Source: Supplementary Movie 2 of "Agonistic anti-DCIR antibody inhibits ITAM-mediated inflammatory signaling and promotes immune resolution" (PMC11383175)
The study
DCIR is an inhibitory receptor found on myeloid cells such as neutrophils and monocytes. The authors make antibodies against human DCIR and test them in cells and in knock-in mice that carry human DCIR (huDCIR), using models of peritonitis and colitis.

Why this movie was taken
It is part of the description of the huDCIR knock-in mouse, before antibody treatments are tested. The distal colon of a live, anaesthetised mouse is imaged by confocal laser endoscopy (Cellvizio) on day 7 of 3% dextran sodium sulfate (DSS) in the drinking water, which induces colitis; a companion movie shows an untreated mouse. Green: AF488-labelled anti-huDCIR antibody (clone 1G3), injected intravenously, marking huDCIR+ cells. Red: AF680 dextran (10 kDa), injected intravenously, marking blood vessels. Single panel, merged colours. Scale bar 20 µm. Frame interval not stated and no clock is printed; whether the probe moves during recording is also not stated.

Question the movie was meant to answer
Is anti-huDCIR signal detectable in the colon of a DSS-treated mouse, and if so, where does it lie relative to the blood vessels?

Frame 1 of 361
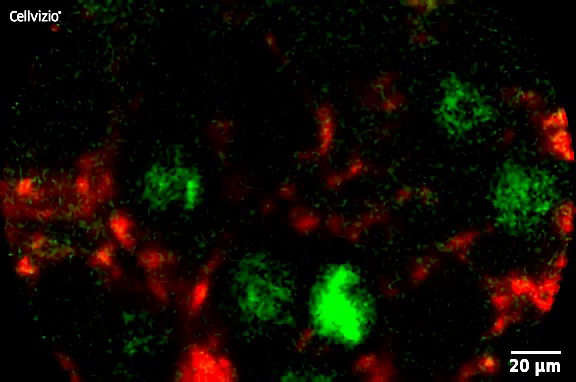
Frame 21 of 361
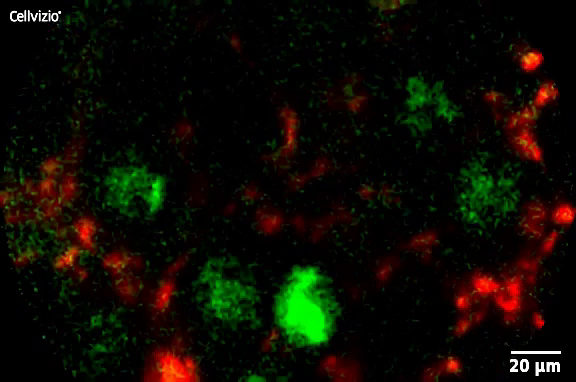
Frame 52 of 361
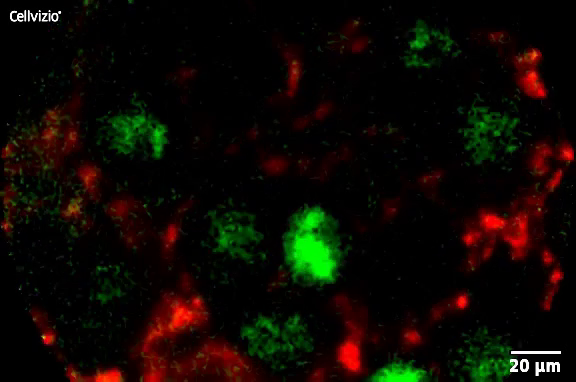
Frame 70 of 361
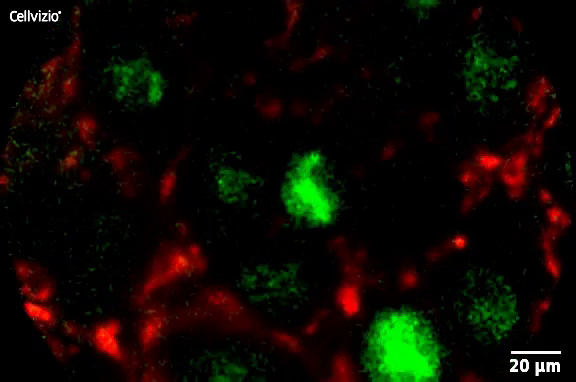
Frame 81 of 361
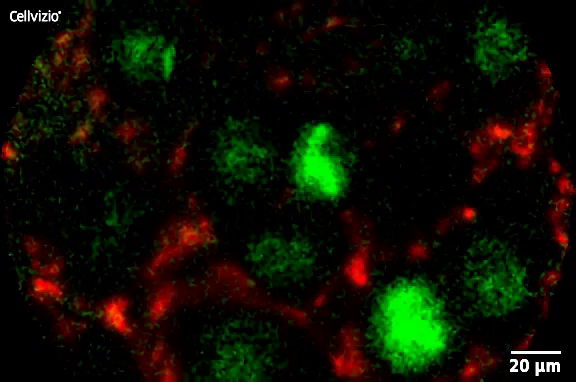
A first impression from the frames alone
Clear huDCIR signal lies in compact islands at mesh centres, with almost no scattered cells beside the capillaries. Seen: almost all clear signal is in discrete bodies about 10-35 µm wide near the centres of vessel-framed spaces. Around the best-framed ones, an unlabelled gap of several to about 15 µm separates signal from vessel. Few convincing single cells lie along capillaries. Established: DCIR is expected on myeloid cells, and colonic macrophages, dendritic cells and recruited monocytes normally lie in the stroma around crypts and vessels. Inference: the distribution does not look like simple stromal infiltration. It could mean that labelled neutrophils or exudate have crossed into crypt lumens, that antibody has leaked into lumens, or that stromal cells carry too little receptor or antibody for the probe to detect. This pattern says more about what the islands are than their brightness does.

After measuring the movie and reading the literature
DCIR label fills apparent crypts, faint between them
In one movie of one mouse with chemically induced colitis, the bright anti-DCIR label forms 12 compact bodies where crypt centres should be, much as the paper reports, while averaging shows weak, repeatable green signal on the dextran-marked tissue between them, so that tissue cannot be called free of labelled cells.

What is missing comes first. This is one movie of one mouse, without an epithelial marker, a section, or a labelled-isotype control. What the bodies are, and why tissue between them is dim, is therefore inferred.

What is seen is clear. Stitching the sliding field into one map gives 12 compact green bodies. Green objects hold 81% of above-background green. Eleven of the 12 lie further from the red framework than the middle of a random placement would; one of the two brightest does not. Nine of 12 keep a gap of at least 5 µm, while three, including both brightest, nearly reach the red. The naive movie has none.

The best reading is neutrophils and exudate in crypt lumens. An elastase probe of another colour shows bodies of similar size in two of three other DSS movies, and the paper's figure puts such signal inside epithelial rings in mild disease. The authors already describe this movie as crypt-infiltrated DCIR+ cells and discuss crypt abscesses. The main finding is theirs. Leaked or trapped antibody remains possible.

The claim about empty stroma must be narrowed. Separate cells as bright as the dim bodies would have been found: 93 to 100% of inserted test discs were. But of 55 red bodies, 41 carry more green per red than the naive movie's 95th percentile, an approximate comparison because display scaling may differ. This ratio repeats between frame blocks (0.88). About half its variance follows position, gain and brightness; after removing those it still repeats (0.66), and it does not rise toward the islands. That leaves labelled stromal phagocytes or autofluorescent ones, which this movie cannot separate. Human Crohn's colon in Fig 1F appears to show DCIR+ cells in the tissue itself, so true absence would be surprising.

Two design points limit the wording. The dextran was nine days old, so red probably marks material kept in stroma rather than flowing blood. And the antibody was intravenous: in another DSS study, mucosal neutrophils were plentiful but stained poorly by that route. Unequal access could make stroma look empty. The reading that the label follows recently circulating cells is untested and I rate it at 15%.

Deciding needs sections with epithelial, vessel, neutrophil and macrophage markers, the knock-in's tdTomato reporter, labelled isotype, uninjected DSS mice, and staining after fixation.

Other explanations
A. Free or trapped antibody in lumens: about 12% as whole explanation, about 40% as a contributor. For: no AF488-isotype control found in the passages read. Against: some framed spaces are empty beside filled ones; elastase bodies resemble them.
B. Autofluorescent luminal debris: about 5-8% as whole explanation. For: in S6, without AF488, 12 of 14 elastase detections in two frames are clearly green too. Confounded by acriflavine, which stains dead cells and DNA (established). Against: 0 bodies in the naive movie, though that lacks debris.
C. Stroma truly lacks huDCIR+ cells: about 10%. Against: weak green on red bodies (41 of 55 above naive 95th percentile), and Fig 1F, where DCIR+ cells in human Crohn's colon appear to lie in the tissue beneath the epithelium (my reading of the picture).
D. What the weak stromal green is: autofluorescent or dextran-laden phagocytes about 45%; real labelled stromal myeloid cells about 35%; crosstalk, video colour compression or gain about 20%. Green tracks red overall (r = 0.67), and 49% of ratio variance follows position and brightness covariates, which favours artefact in part. The 0.66 residual agreement argues against position and gain alone, but not against autofluorescence.
E. The red is not flowing blood: about 75%, inferred. Dextran of 10 kDa was given two days before DSS, nine days before this movie; it should clear from blood within hours (established). A continuous net in the naive movie is separate bodies here. So distances are to dextran-bearing stroma, not proven capillaries.

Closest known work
Nearest: PMC11383175 (source, opened): same bodies, placed in crypts by the authors. Left as new: only the measured centring and gap, and the weak green on stromal dextran bodies, whose cause is untested. PMC9802210 (opened): DSS fills lamina propria with neutrophils by days 4-6; intravenous anti-Gr1 stains mucosal neutrophils poorly; after biopsy wounding most luminal neutrophils are antibody-labelled newcomers. Same labelling issue; differs in marker, wounding and method. PMC4619019 (opened): mouse Dcir1 in DSS colitis, neutrophils and crypt abscesses by histology. PMC4113383 (opened): DCIR-deficient mice in DSS, histology; cites internalisation of antibody-bound DCIR. PMC6912230 (opened): intravenous anti-Gr-1 with isotype control in DSS colitis, whole-body resolution. PMC7067862 (opened at passages, abstract seen): macrophages line lamina propria vessels; no dextran-uptake evidence found there.

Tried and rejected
Phase-correlation map smeared; replaced by template tracking. Field-edge gain: repeated within the central 64 µm radius, frames 1-300. Position and gain as the whole cause of stromal ratio: not sufficient, but explains 49%. Scatter from islands: ratio runs the other way. Chance centring: 11 of 12 above random median. S6 green as proof of autofluorescence: confounded by acriflavine. Low-threshold object counts in S2 and S3 include noise and are not used. Earlier count of 51 red bodies became 55 when the same rule was re-run with clipped windows at the map edge; 55 is used.

